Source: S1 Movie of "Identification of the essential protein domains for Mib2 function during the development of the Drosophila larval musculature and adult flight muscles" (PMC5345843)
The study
The authors test which parts of the Mib2 protein, a muscle-associated E3 ubiquitin ligase, matter for Drosophila muscles. They use deletion constructs in embryos and new mib2 mutant alleles, and film muscles in living pupae.

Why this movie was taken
It is a control (no mib2 mutation) for comparison with mib2 mutant pupae. One intact pupa is seen in dorsal view, anterior to the left, in a single greyscale panel. Mhc-tau::GFP labels muscle tissue (bright). Confocal stacks (25-32 sections, 7-8 µm steps, 10x objective) were taken every 5 min at 22°C, from early stage P4 to P7/8. The printed clock (h:min:s) runs from -7:15 to 49:15; zero is the onset of abdominal compaction, about 8 h after puparium formation at 25°C. Scale bar 100 µm. Where drawn, filled arrowheads mark thoracic oblique muscles and dorsal longitudinal flight muscles (DLMs); empty arrowheads mark dorso-ventral flight muscles (DVMs).

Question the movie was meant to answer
What happens to the muscles of the thorax and abdomen during normal metamorphosis, where, and when?

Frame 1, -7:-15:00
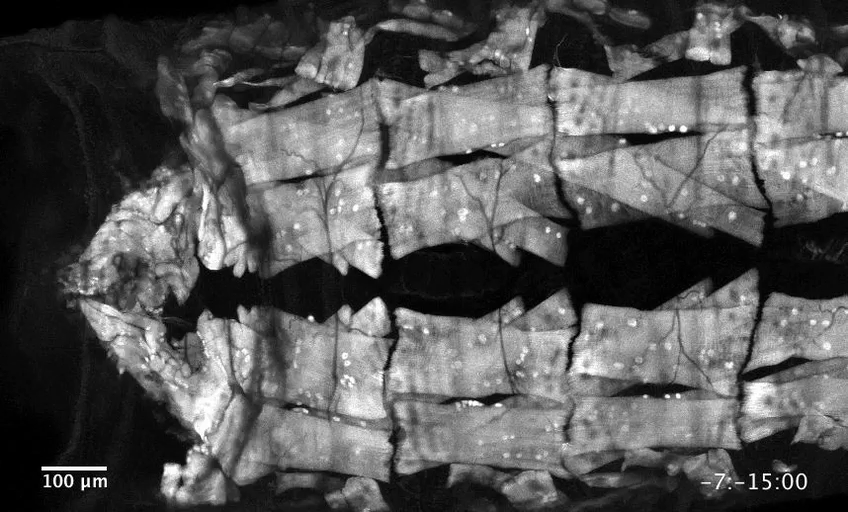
The animal is entering metamorphosis with much of its larval body-wall musculature still intact. Each larval muscle is a single multinucleate fibre, normally anchored at both ends to epidermal tendon cells, and the segmentally repeated sets drive crawling. Here, broad Mhc-tau::GFP-positive fibres on either side of the dorsal midline meet end to end at narrow, jagged segment borders, with faint cross-striation and straight edges that argue for preserved sarcomeres and attachments. The round bright spots are probably nuclei or the microtubule-rich zones around them, and the fine dark branches crossing the fibres are probably tracheae.

The anterior muscles look different: they form a crumpled, mottled, irregular mass, suggesting that remodelling or breakdown has begun there, although a single frame cannot exclude contraction or folding. The lateral fibres are also bunched.

From other work, most larval thoracic muscles histolyse, while a few oblique fibres are spared as templates onto which myoblasts fuse to build the DLMs; DVMs form de novo. Many abdominal muscles are also removed, but some persist until after eclosion. No flight muscle is recognisable yet. With mib2 unmutated, this pupa will set the normal place and timing of loss, survival and construction against which mutant muscles can be judged.

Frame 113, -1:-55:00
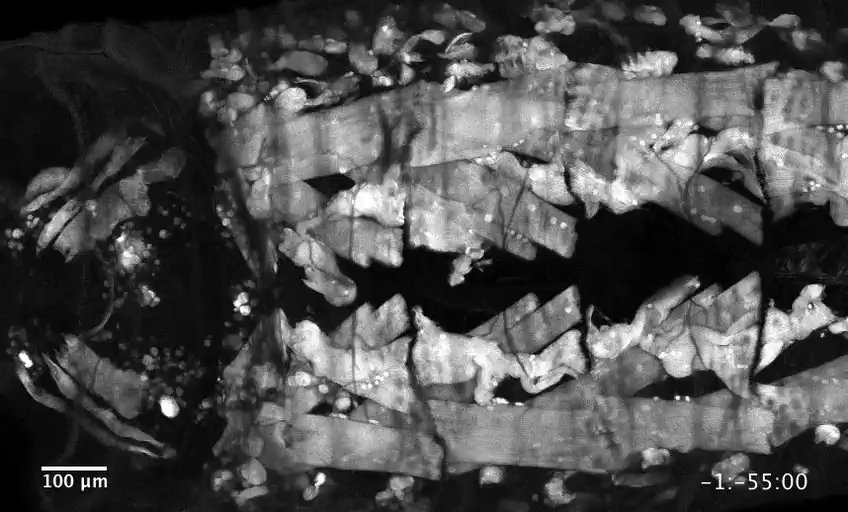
The pupa is dismantling larval muscle selectively, first in the thorax and then in the abdomen. The anterior mass fragments within the first 100 minutes or so, supporting the earlier suspicion of breakdown. Three oblique fibres remain on each side: the spared DLM templates, probably hidden beneath that mass before. They stay elongated amid rounded, GFP-positive bodies, probably sarcolytes (muscle fragments) or haemocytes that have engulfed them; Mhc-tau::GFP alone cannot tell which.

Abdominal loss becomes obvious from about -4 h. Individual dorsal fibres near the midline pull away, shorten and crumple into brighter folds with free ends, probably because detachment lets the fibre recoil and concentrates its labelled material. Lateral muscles also break into rounded pieces. Yet neighbouring long fibres stay straight and attached, so fate differs between fibres in one segment. From other work, ecdysone drives this histolysis; fibre-specific responses probably decide which survive. No template splitting or DVM is visible yet.

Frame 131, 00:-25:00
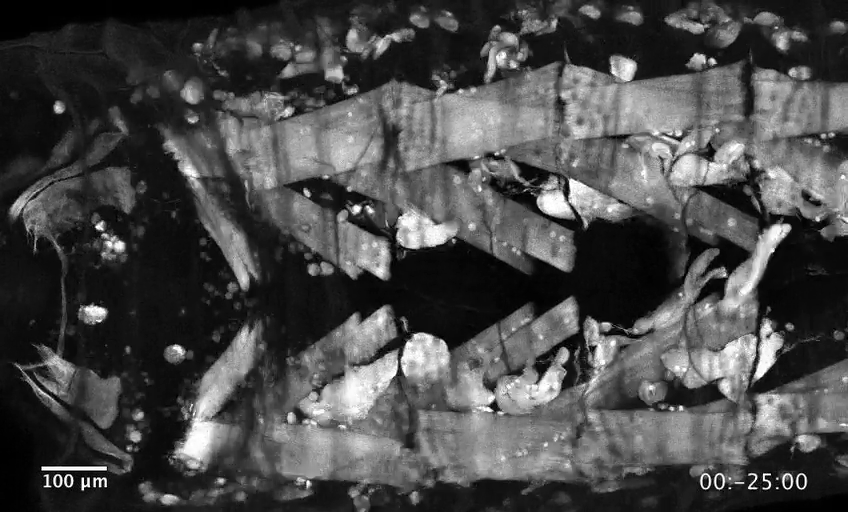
The pupa is clearing doomed abdominal fibres while the spared ones keep their tension and anchorage. Bright dorsal fibres shorten into compact lumps, many still held at one segment border, so one end probably lets go before the other. Near the midline in the anterior abdomen, one fragment rounds up by about -1:35 and is gone by -1:15, whether drifted, dispersed or engulfed. Removal exposes straight, square-ended oblique fibres, probably the dorsal internal obliques, which in other work lie beneath the doomed external obliques and survive metamorphosis [PMC4855724]. The long fibres farther from the midline also stay intact, but being attached now does not show that they will last.

From about -0:55, oblique fibres at the thorax–abdomen boundary, previously bunched, extend into the gap as the anterior abdomen shifts forward. Tissue movement or relaxation probably unfolds them; new growth would be too slow.

The thoracic templates survive amid fewer fragments. In the last half hour they shift, look shorter or more bent, and show ragged ends, possibly from altered attachments or body movement. They have not visibly split, and DVMs remain undetectable.

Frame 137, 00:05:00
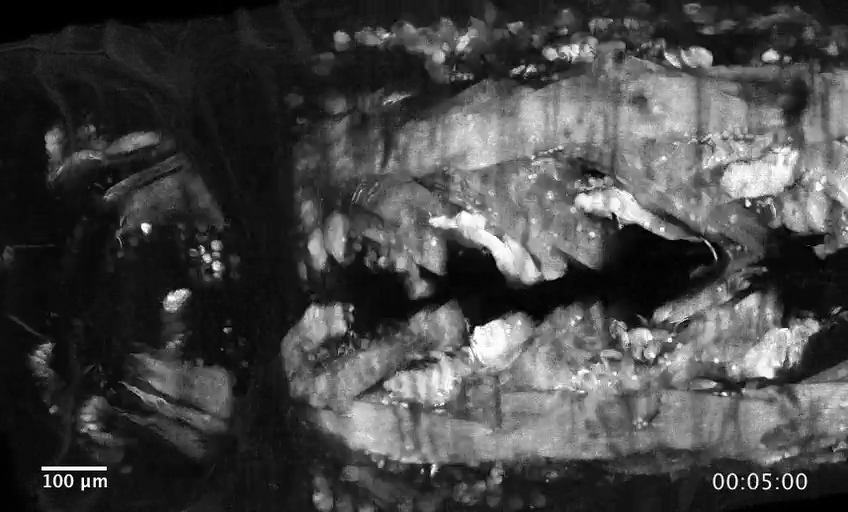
The pupa begins abdominal compaction, probably powered by the larval abdominal fibres it has spared. At first the change is small: by -0:05 an anterior long fibre on one side has become a shorter, brighter block, consistent with local contraction, while most neighbours stay straight. Within the next ten minutes the front of the abdominal musculature moves back roughly 150 µm. Posterior fibres move less, so the abdomen shortens rather than simply sliding. The straight oblique fibres crumple and segment borders blur, partly because tissue moved during the stack. Some fibres must be folding passively, and active shortening cannot be separated from this here.

The thoracic templates are carried backward too and now lie as broader, parallel bands, probably repositioned or unfolded rather than grown or split. A muscle-free gap separates them from the abdomen, and the oblique fibres at that boundary no longer extend into it. From other work, such contractions precede head eversion, which would explain why these muscles outlive their neighbours. No DVM is visible.

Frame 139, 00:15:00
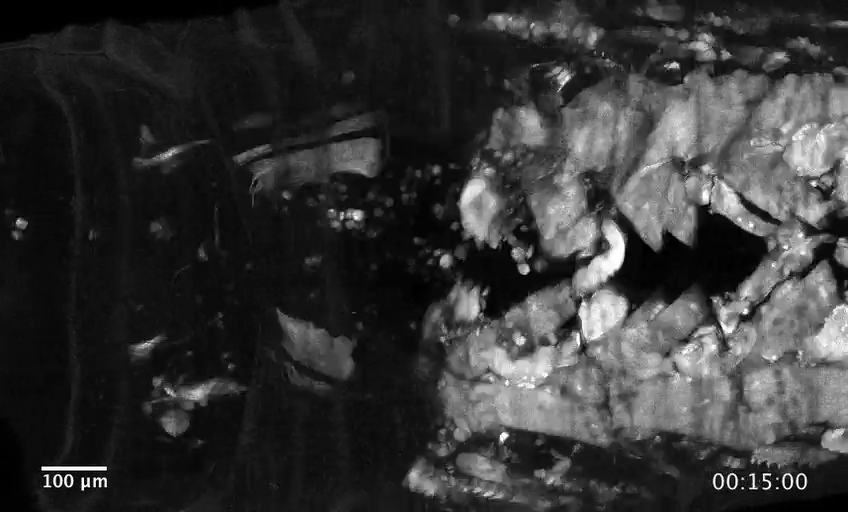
The abdomen is now compacting in earnest, drawing the front of the animal backward inside the puparium. In ten minutes the leading edge of the abdominal musculature retreats another 240-270 µm, while landmarks farther back move about 160 µm, so the body shortens and slides at once. Faint anterior outlines, probably puparial, stay put, which argues against drift. The spared long fibres now look shorter and scalloped with crowded borders, consistent with their contraction supplying the force. A detached midline fibre curls into a hook, probably buckled passively.

The thoracic templates travel back about as far as the abdominal front, so the gap between them hardly changes: the thorax is being towed. One side's bands stay elongated, while the other side's bend and look shorter, probably from uneven strain or tilt. Small rounded bodies scatter through the gap, probably sarcolytes or haemocytes carried by displaced haemolymph. From other work, this retreat and pressure rise prepare for head eversion, which is not visible here.

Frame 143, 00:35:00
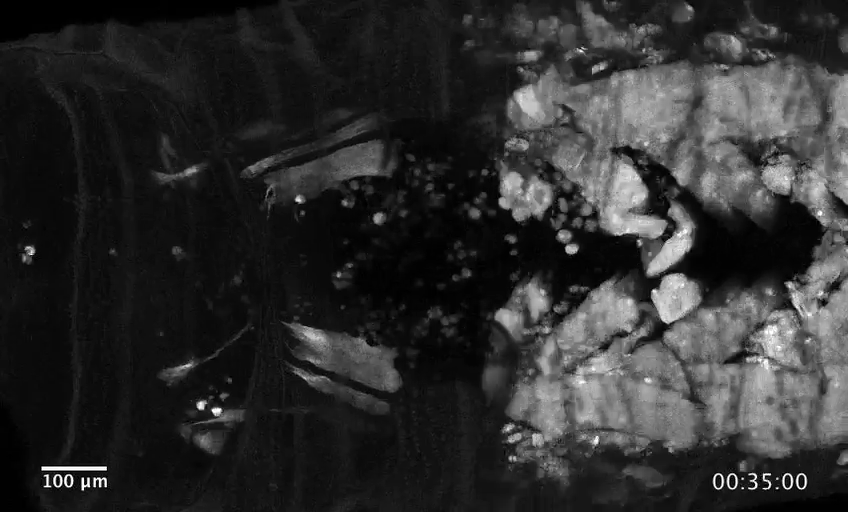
Compaction has slowed: the pupa is holding its shortened posture and making smaller adjustments. The abdominal muscle front retreats only about 60-110 µm in these 20 minutes, mostly in the second half, against about 250 µm in the preceding ten. Partway through, the spared long fibres straighten and an oblique fibre lies stretched; by 00:35 that oblique region is folded again. This suggests partial relaxation followed by renewed contraction, though frames this far apart cannot resolve a rhythm.

The thorax is no longer simply towed. Its templates end nearly where they began, so the gap to the abdomen widens, modestly but on both sides. Many more small rounded bodies now occupy that gap, probably sarcolytes or haemocytes moved by haemolymph. The bent, shortened templates have straightened into long parallel bands matching the other side, supporting uneven strain or tilt rather than damage. Detached midline fibres remain as bright, folded remnants. Template splitting, DVMs and head eversion are still not visible.

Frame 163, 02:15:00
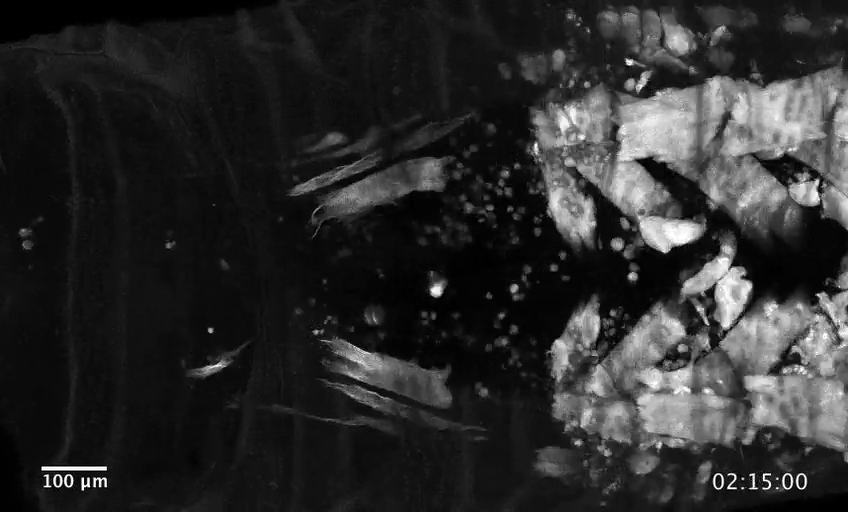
The pupa relaxes on one side, then compacts again more slowly. By 00:45 the abdominal muscle front rebounds forward by about 50 µm on one side but hardly moves on the other; both then retreat, ending about 50-70 µm behind their 00:35 position. That supports the earlier idea of alternating relaxation and contraction, and the asymmetry fits the left-right alternating contractions known from pupal ecdysis [PMC8331185], although frames ten minutes apart cannot show a rhythm. The spared long fibres straighten and their segment borders sharpen while the abdomen stays displaced, so the shortened posture probably no longer depends on strong fibre shortening alone.

The thoracic templates drift back about 80 µm, mostly after 01:05, and the gap narrows again. A thin third band on each side becomes clearer, probably through a change in depth; no splitting is evident. Most smaller muscle remnants beside and ahead of the templates fade or disappear by about 01:45, consistent with clearance, though movement out of view is possible; on one side a short fibre just ahead of them persists.

From about 01:45, the most anterior abdominal fibres look patchy and pitted with round bodies, perhaps early degeneration. Detached midline remnants persist, so clearance is slow. Neither DVMs nor head eversion is visible.

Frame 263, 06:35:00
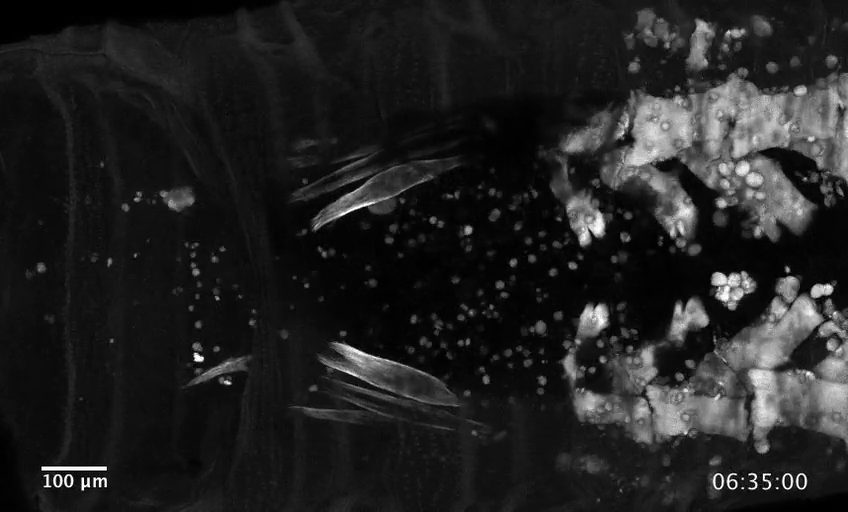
The anterior abdominal obliques now thin and erode, while the long fibres beside them stay largely continuous. The obliques' midline ends are forked by about 03:45, the front ones earlier, and from about 05:55 several fibres hollow out in the middle. By 06:35 some bright midline ends look isolated, although dim signal still spans at least one of the gaps. This could be the start of death or a severe local atrophy; from other work, dorsal internal obliques shrink early in pupal life yet survive [PMC4785973], so their fate is still open. Rounded nuclei or adhering haemocytes stand out on the long fibres.

Detached midline remnants of the first round of destruction stay as smooth lumps until about 05:05, then break up one after another; the last large one becomes a cluster of spheres, probably sarcolytes, by 06:35.

The templates survive nearby. Labels confirm three per side. From about 03:45 the broadest on each side narrows and brightens, its blunt rear end tapering to a spindle, probably through reattachment, tension and remodelling. Extra fine strands on one side could be early splitting or a depth change.

Rounded bodies spread forward through the thorax and beyond, consistent with haemolymph flow. Head eversion is not directly resolved; DVMs remain undetectable.

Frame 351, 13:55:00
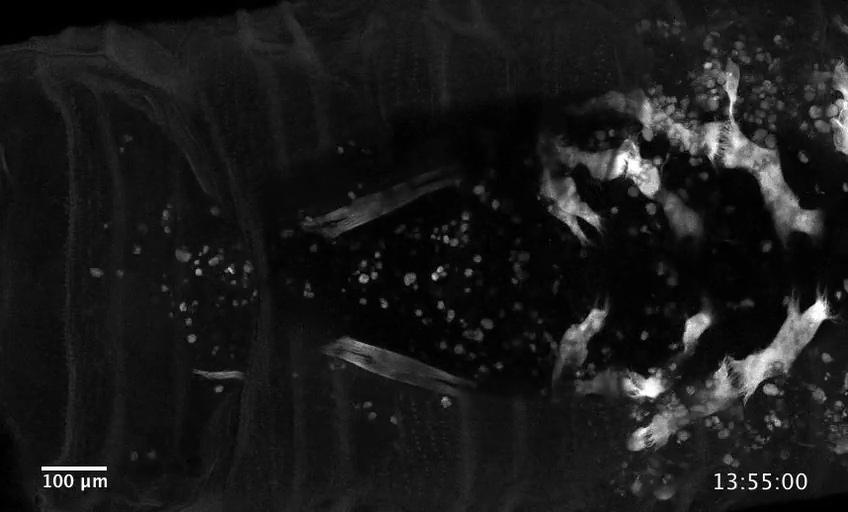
The pupa now destroys the long fibres that survived compaction, while the obliques outlast them. At 07:45 the long fibres are still largely continuous; erosion then starts in the most anterior segment at about 08:00 and sweeps backward, turning fibre after fibre into packed spheres, probably sarcolytes and haemocytes, by about 10:35. By 12:45 little more than scattered bodies remains. Position and timing fit the lateral external obliques, which in other recordings break down 5-10 h after head eversion [PMC4855724]; they outlast the external fibres near the midline but are doomed too.

One posterior oblique per side stays continuous but narrows, probably remodelling by atrophy. From about 11:25 its ends become bristly, possibly protrusions or fraying at changing attachments. The more anterior obliques are thinner and uneven, with bright clumps, dim stretches and forked ends; one on one side shows a midline piece apparently cut off from the rest, though dim signal still lies between them. Atrophy therefore differs in degree between segments.

In the thorax, the broad templates develop lengthwise gaps from about 08:35, the first good evidence of splitting, though closely apposed templates could look similar. Their later dimming, with outer strands fading, may reflect sarcomere loss or depth. Myoblast fusion is not visible, and DVMs remain undetectable.

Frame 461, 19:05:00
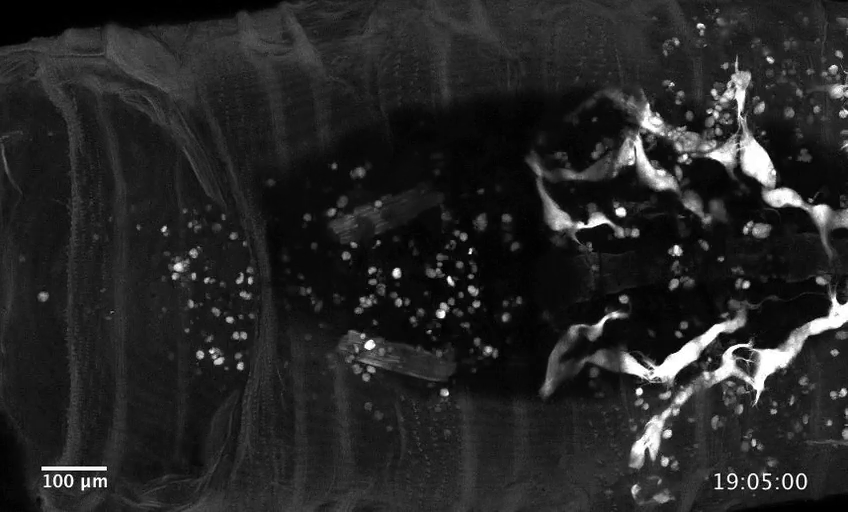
The surviving abdominal obliques are being remodelled, not cleared. In the one that looked interrupted, a bright, narrow bridge links the midline piece to the rest by 15:25, and by 17:05 the two form one continuous fibre. Dim signal already lay across the gap before this, so a thin or out-of-focus stretch has probably thickened or come into view rather than two fragments having fused. By 19:05 several obliques are thin and sinuous, locally constricted or swollen, with tapering tips and fine processes. That fits atrophy and changing attachments in muscles kept for adult life. Their brightening partly follows a general rise in background, so it need not mean more myosin expression.

In the thorax, filled arrowheads at 18:00 confirm the templates as developing DLMs. They shorten from about 250 to 185 µm and keep fine lengthwise divisions, supporting the earlier evidence of splitting. From other work, DLM fibres compact before re-extending [PMC11081514]; this is probably compaction, though tilt could contribute. Myoblast fusion and DVMs remain undetectable. A faint midline band visible from 17:05 is possibly the dorsal vessel.

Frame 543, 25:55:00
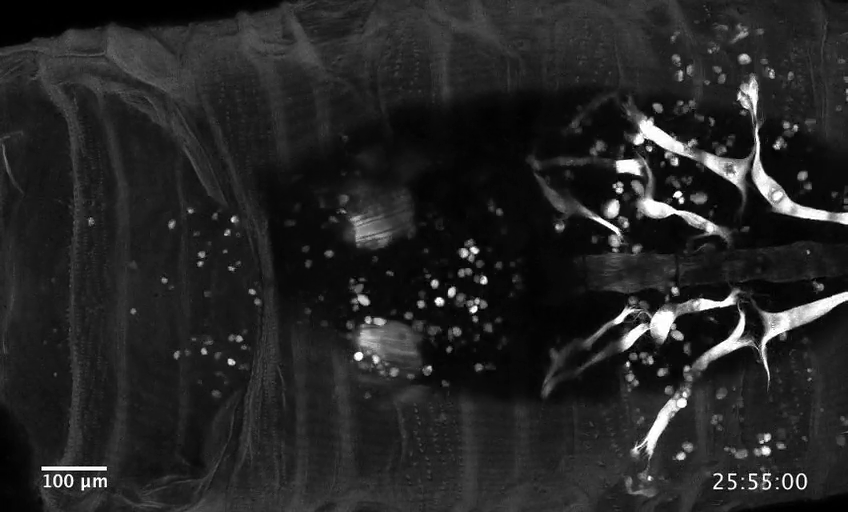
The developing DLMs are now compacting strongly, so the shortening I called probable compaction at 19:05 is well supported. On both sides the muscles shorten from about 175 to 105 µm while roughly doubling in width, progressively from about 21:25. Because width grows as length falls, tilt alone is a poor explanation. Their parallel subdivisions persist and brighten from about 22:25, probably through crowding of labelled material, with new myosin expression possible. From other work, this phase accompanies attachment to tendon cells and tension build-up before regrowth. Hazy signal lateral to them could be early DVMs, but remains unresolved.

The abdominal obliques stay continuous and become smoother and straighter, while fine processes fringe their inner ends and segment-border junctions. This fits atrophy giving way to stabilised attachments. The midline band becomes a striated tube, strengthening its identification as the dorsal vessel; fine strands beside it at 20:15–21:25 largely disappear by 23:45. Fewer rounded bodies remain anteriorly, suggesting clearance or redistribution.

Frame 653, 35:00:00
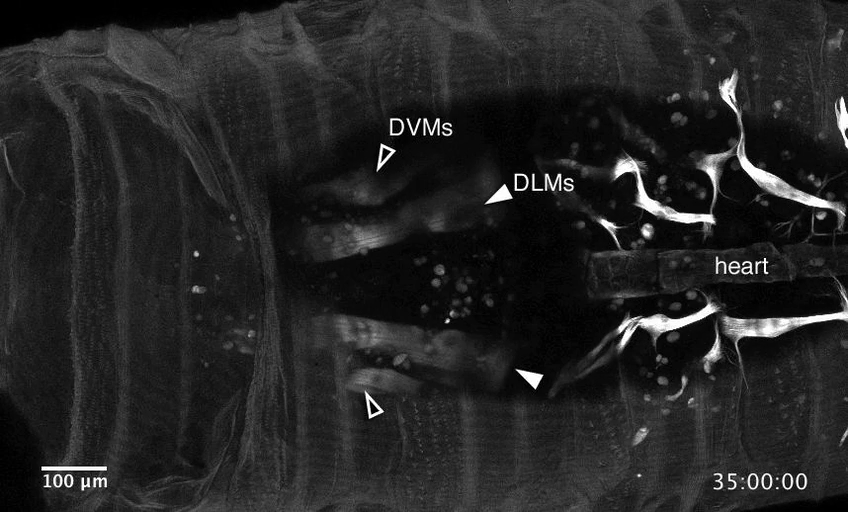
The developing flight muscles switch from compaction to rapid elongation. The DLMs grow from about 105 to 320 µm in nine hours, roughly doubling by 29:05 and then slowing. They advance at both ends, farther at the rear, so this is not simple displacement. From other work, this regrowth accompanies sarcomere addition between tendon attachments [PMC11081514]. The hazy lateral signal sharpens into separate bands from about 28:00, now labelled DVMs, which supports the earlier suspicion. Their dorsoventral course probably foreshortens them in dorsal view.

In the abdomen, one anterior lateral oblique per side thins, becomes pitted with rounded bodies and appears to break between about 32:05 and 33:35. By 35:00 a short medial piece remains, while the lateral part is dim but still detectable on both sides. The symmetry argues against chance damage. It could be late clearance, or extreme atrophy that leaves a link too thin or too deep to see, as the earlier reconnection of another oblique suggests. Its neighbours stay continuous, with smoother outlines and frayed or branching ends, probably at stabilising attachments. The label confirms the midline tube as the heart. Rounded bodies become fewer and dimmer, suggesting debris clearance.

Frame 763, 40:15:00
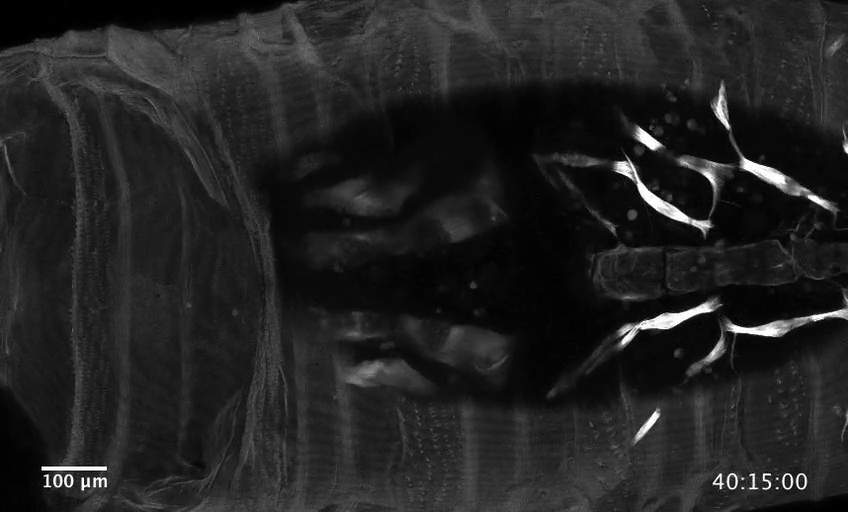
The flight muscles now consolidate after their growth spurt. The DLMs stay about 320 µm long, so elongation has nearly stopped, while their rear ends become broader and patchier. At that rear end a thin, curved strand appears on one side by about 38:35 and faintly on the other by 40:15; its identity is unclear. The DVMs brighten relative to the DLMs, consistent with accumulating myosin, although changing depth could contribute. Myofibrils are probably assembling, but sarcomeres are not resolved.

Debris clearance accelerates: rounded bodies remain numerous between the DLMs until 37:05, thin out by 38:45 and are nearly gone by 40:15. Haemocytes may have digested or carried away muscle fragments, or moved out of view.

The retained abdominal obliques become smoother and straighter, and their frayed tips become neater, supporting stabilised attachments. A thin strand near the front of the heart fades, so selective loss or a change in depth may continue. The lateral part of the oblique that seemed to break on each side, never quite lost from view, brightens into a short bar from about 36:45, in line with the medial piece. This favours a remodelled fibre with a thin or hidden middle over a destroyed one, though a new adult muscle is possible.

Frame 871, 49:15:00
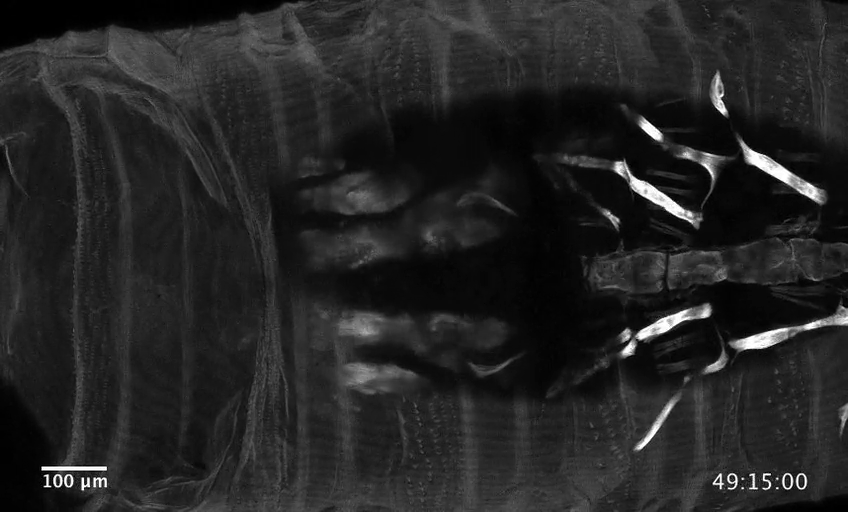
The pupa now builds adult abdominal muscles among the remodelled larval ones. Faint strands at about 42:30 become, by 44:45, sets of thin parallel fibres on both sides of the heart, roughly 60 µm long and aligned with the body axis, and they keep brightening until 49:15. From other work, dorsal adult muscles form de novo by fusion of myoblasts; the label probably reports these fibres switching on myosin after fusion, which is not itself visible.

The retained obliques straighten, their ends become blunter, and dark spots appear inside, probably nuclei excluding the label. The lateral bars now join the medial pieces of the obliques that seemed to break: from about 42:55 a continuous fibre runs on both sides. On one side the join drops out at about 46:05–46:35 and returns by 47:05, so depth or movement can hide a thin stretch. These fibres were remodelled and kept. Rounded abdominal bodies are nearly gone by 44:45, suggesting debris clearance is finishing.

The DLMs keep their length. Their anterior ends and the DVM region look denser, consistent with continued myofibril assembly, though brightness fluctuates with depth. The thin, curved strand at the DLMs' rear is now clear on both sides.

